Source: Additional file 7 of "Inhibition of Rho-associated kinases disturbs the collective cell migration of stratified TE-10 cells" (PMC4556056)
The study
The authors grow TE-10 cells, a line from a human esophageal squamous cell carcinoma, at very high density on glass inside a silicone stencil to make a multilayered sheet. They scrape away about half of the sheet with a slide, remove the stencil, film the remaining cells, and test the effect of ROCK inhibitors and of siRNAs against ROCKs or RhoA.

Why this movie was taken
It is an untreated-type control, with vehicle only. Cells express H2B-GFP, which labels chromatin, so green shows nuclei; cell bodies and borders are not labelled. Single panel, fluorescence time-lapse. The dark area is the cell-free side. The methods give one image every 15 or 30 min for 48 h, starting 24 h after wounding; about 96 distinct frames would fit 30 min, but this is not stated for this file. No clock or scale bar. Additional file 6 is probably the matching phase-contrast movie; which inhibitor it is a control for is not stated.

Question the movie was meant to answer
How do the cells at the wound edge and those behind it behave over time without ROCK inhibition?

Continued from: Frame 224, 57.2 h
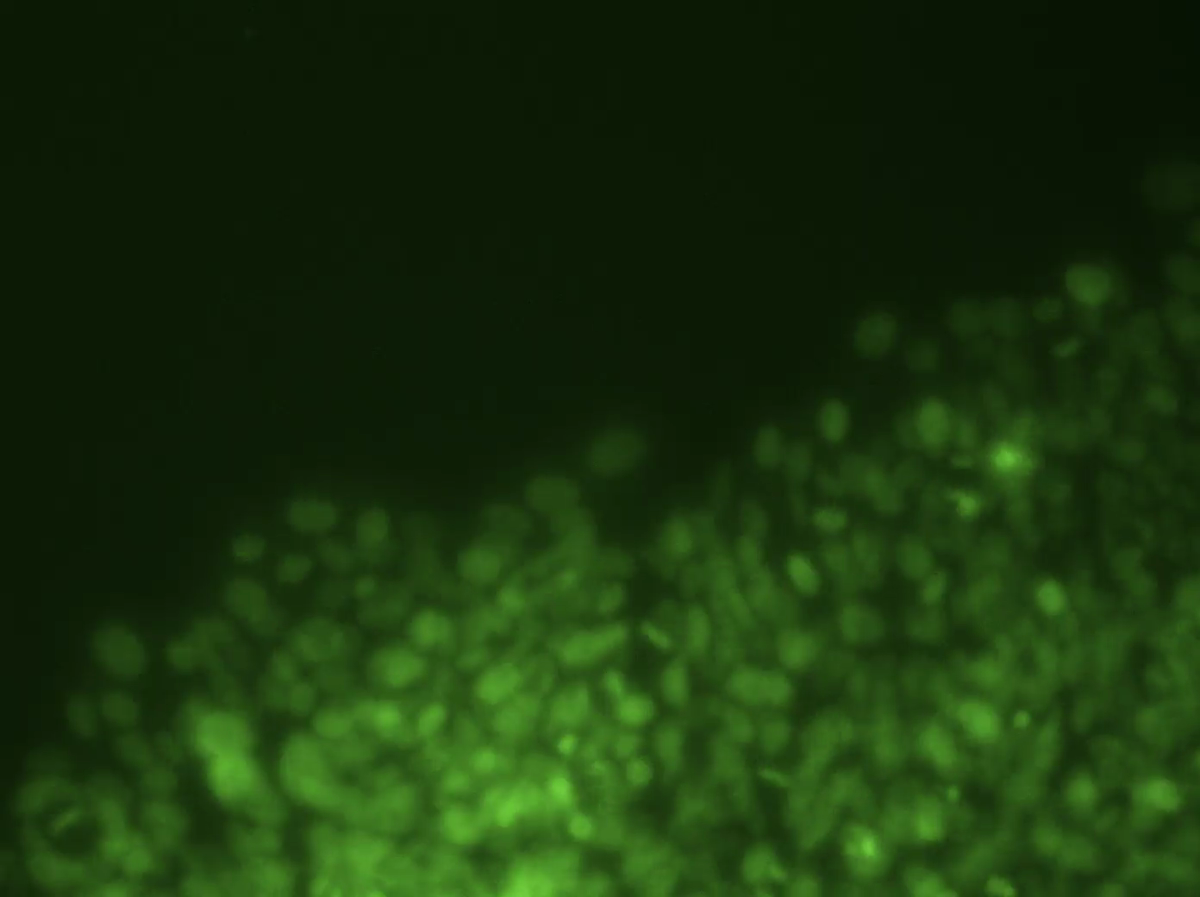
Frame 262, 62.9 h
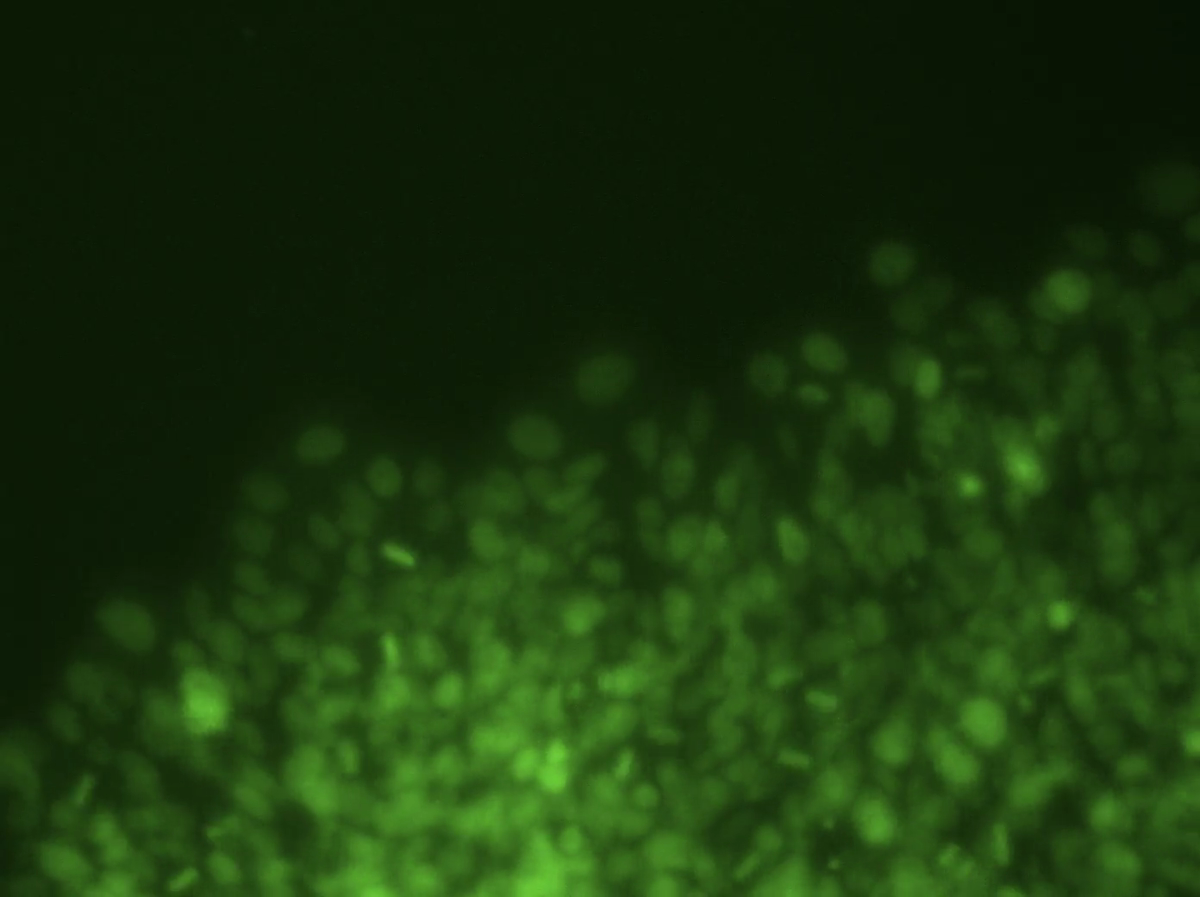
The sheet keeps its cohesion, and the middle of its front now advances fastest. Edge nuclei on both sides of the notch gain about one to one and a half nuclear lengths. The leader beyond the notch does so mostly outward, after only a slight backward slip along the edge. Nuclei from behind move up into the notch about as fast as its sides advance, so it travels outward but stays roughly two nuclear lengths deep, while margin nuclei farther out gain half a length or less. Cells drawn forward beside advancing neighbours could explain this, though gap-directed crawling would look similar.

The blurred masses behind the stack's edge separate into individual nuclei, again consistent with thinning, although a focus change could contribute.

Near the stack's margin, a chromatin ring at 58.1 h becomes paired bars at 59.2 h, consistent with normal anaphase. By 62.9 h condensed bars are scattered many rows deep, so proliferation is not confined to the front. The delayed rod near the notch lasts until 58.3 h, more than six hours, then appears as one compact, round body, with a dark centre at 59.8 h, and no sister pair. It could be a plate seen end-on, still arrested, or a cell leaving mitosis undivided. A second rod forms beside it by 59.3 h and is gone by 61.9 h, probably a separate division.

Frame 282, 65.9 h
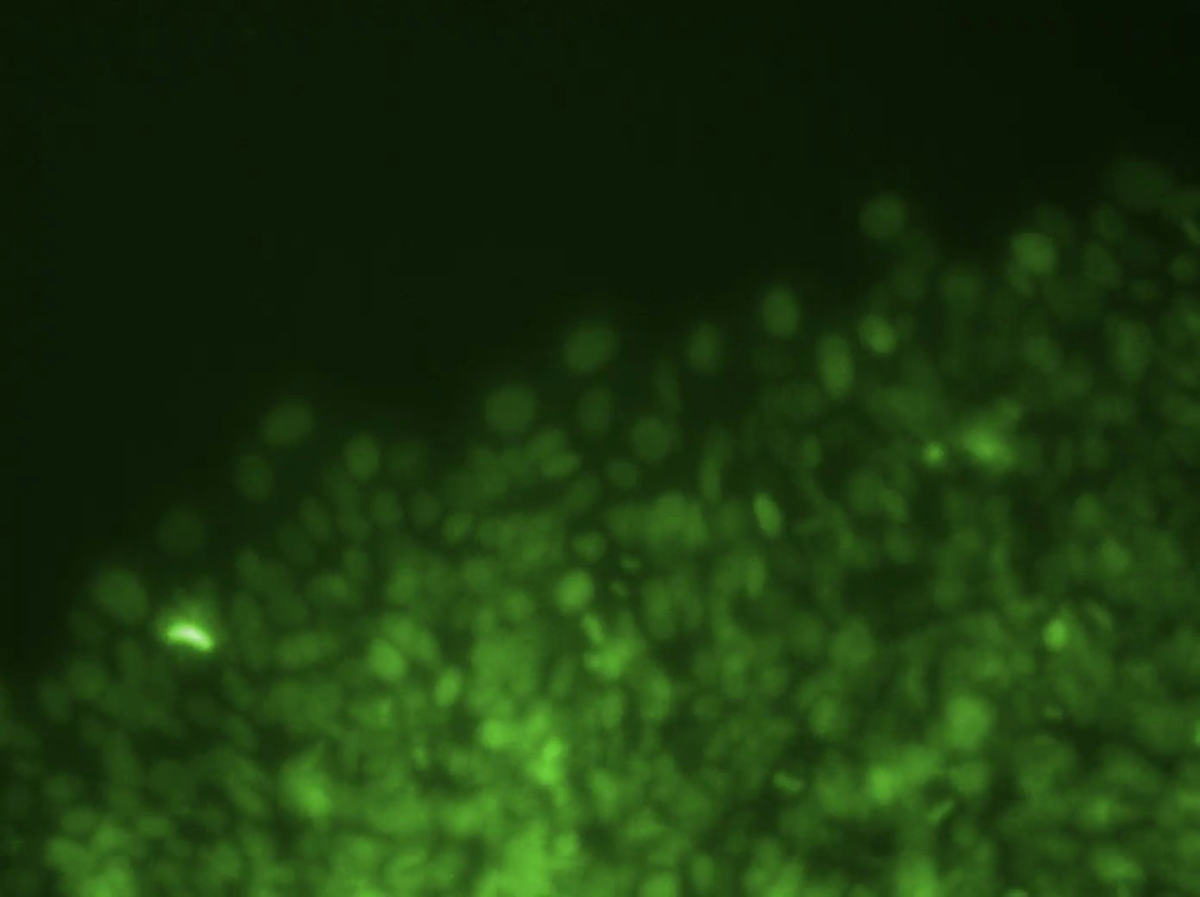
The sheet still advances as a graded, cohesive body: edge nuclei gain roughly half to one and a half nuclear lengths, second-row nuclei keep up, and those many rows deep barely move. The notch is now nearly gone, partly because one edge nucleus slides along the front into it for about one and a half lengths. Sideways movement by margin cells therefore helps straighten the front, alongside filling from behind.

Just behind the stack's margin, an unusually large, bright nucleus condenses by 63.4 h into a three-armed chromatin mass. By 65.9 h it has become one curved plate, with no anaphase yet. Its size suggests a polyploid cell, and clustering of extra spindle poles, known in cancer cells, could turn a tripolar figure into a nearly bipolar one; plate rotation or late chromosome alignment are alternatives. Nearby ordinary plates become paired bars between successive frames, so its delay probably reflects checkpoint signalling from chromosomes not yet properly attached rather than a sheet-wide block.

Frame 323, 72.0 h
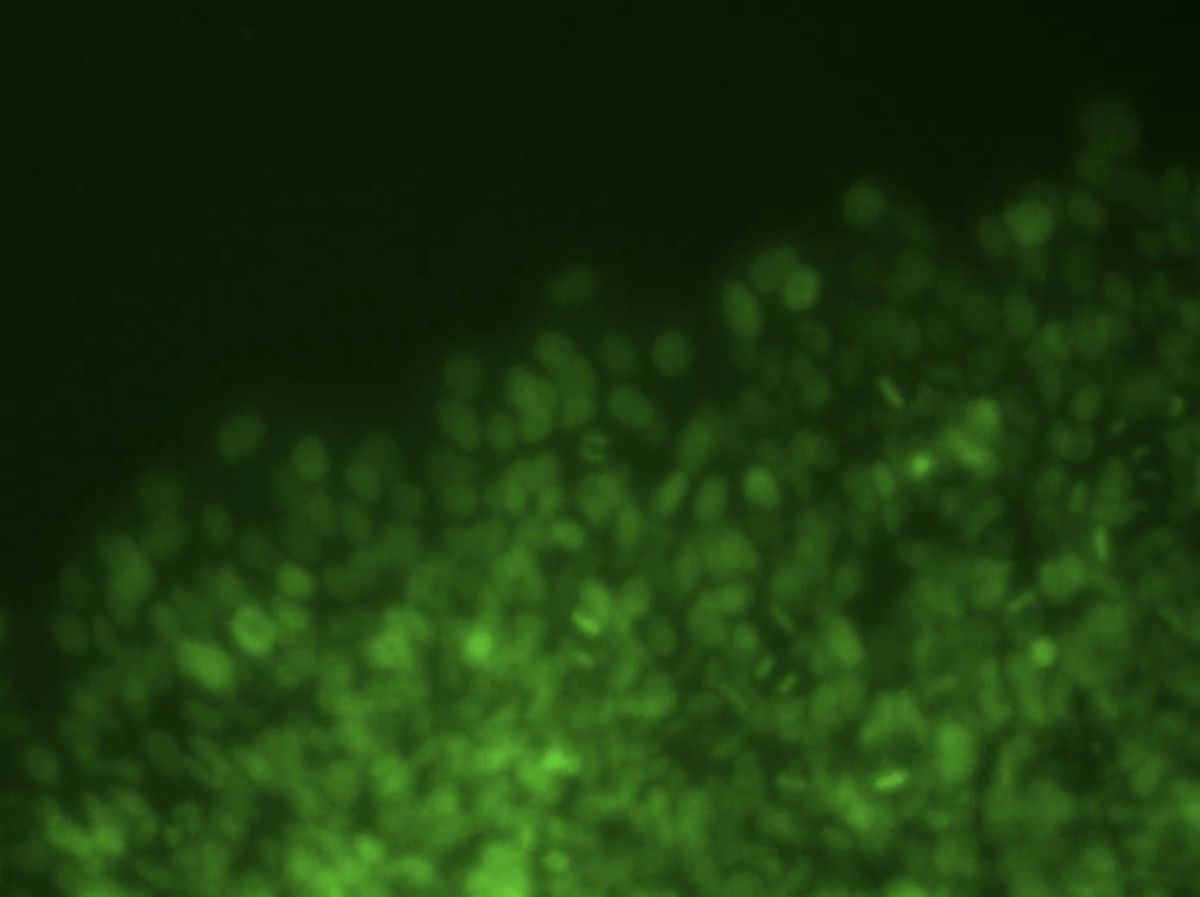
The sheet ends the movie still cohesive, and divisions help rearrange its edge alongside crawling. A leading nucleus forms a plate at 68 h and yields two daughters by 68.4 h. They first separate nearly along the local front, then turn so that one lies ahead of the other by 70 h. Daughter movement after anaphase, rather than the division axis itself, therefore probably sets which one leads. A neighbouring edge cell divides roughly along the margin by 69 h. Farther along, a second-row nucleus moves obliquely up to the edge while the former leader slides sideways, again showing shared leadership. Other leaders gain up to about one nuclear length or stall.

The large three-armed mitosis resolves as bipolar: its plate turns by 66.9 h, splits by 68 h and leaves two large, decondensing nuclei. This fits spindle-pole clustering or late chromosome alignment. The matching phase-contrast film shows this cell strongly rounded, which in other epithelial cells would favour clustering if it reflects high cortical contractility (PMC5748979). Deeper in, another plate persists from 68 to 69.9 h before separating.

Over 48 h, with ROCK uninhibited, edge cells advance without detaching, and cells behind follow, spread and divide; comparison with inhibitor is needed to tell what ROCK contributes.

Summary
A stratified TE-10 sheet closes space by cohesive migration, probably through lamellipodia and integrin grip at the edge, junctions that pull followers along, and ROCK-driven myosin contractility; none of these is labelled here. At 24 h the cut edge is continuous, with nuclei heaped in one stretch. Advance starts unevenly: leaders on the thinner margin move farthest by 30 h, the stack pushes out by 36 h, and both stretches move by 42 h. The notch between them reopens at about 46 h when the cell bridging it rounds up for mitosis, withdraws and divides. It stays about two nuclear lengths deep until 63 h, then shallows to about one by 66 h as cells fill it from behind and from the side. Advance is fastest from 57 to 66 h. By 72 h the front has gained roughly six to eight nuclear lengths without shedding cells. The region behind it has thinned into separate nuclei, while nuclei many rows deep still overlap and barely move. Cells divide throughout, at the margin and deep inside. Division adds cells, but displacement of existing nuclei shows true migration.

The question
Without ROCK inhibition, edge cells lead without breaking away, stall at times, slide along the margin and exchange places. Cells behind keep up in the second row, lag progressively deeper, and apparently spread out of the pile. The frames at 24, 36.2, 52.6, 62.9 and 72 h show the advance and loosening; 57.2 and 65.9 h show edge exchange and graded movement. The movie answers clearly for nuclear movement and cohesion, but only partly for behaviour: lamellipodia, junctions and layer changes are unseen, and this is one field. The phase-contrast film of the same field shows thin, nucleus-free cell sheets ahead of the leading nuclei, consistent with lamellae, and margin cells rounding up to divide. Neither film can show whether ROCK restrains or assists advance; that needs the inhibitor and siRNA movies.

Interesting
1. Some mitoses are slow or multipolar. A plate just behind the stack stays unsplit from 25 to 51 h, its fate unseen; a condensed edge nucleus waits from 32 to 38.8 h and then divides. A three-armed plate in a cell that hardly rounds gives three bodies at 52.2 h, whereas another in a strongly rounded cell (63.4–68 h) resolves as bipolar. Extra centrosomes with variable clustering, which cortical contractility promotes in other epithelial cells (PMC5748979), could explain the contrast. Confidence: high for the delays and the tripolar anaphase, low for cause, with one cell of each kind. Test: label centrosomes and tubulin, image faster, compare sparse with crowded cells, and count tripolar divisions with and without ROCK inhibitor.

2. Margin cells divide both along the front (49.9, 52.6 h) and one behind the other (57.2 h), and daughters that separate along it at 68.4 h then turn until one leads. Orientation and later daughter movement may together decide whether division lengthens or advances the edge. Confidence: high for the variation, low for its effect. Test: measure many axes, follow the daughters, and block mitosis during migration.

3. Many margin nuclei look larger and dimmer than interior ones, with roughly one and a half to two times their projected area from 30 h on. They may be flattened by spreading, or polyploid cells may favour the edge. Confidence: moderate for the difference, since interior nuclei overlap. Test: confocal nuclear volume and DNA content.

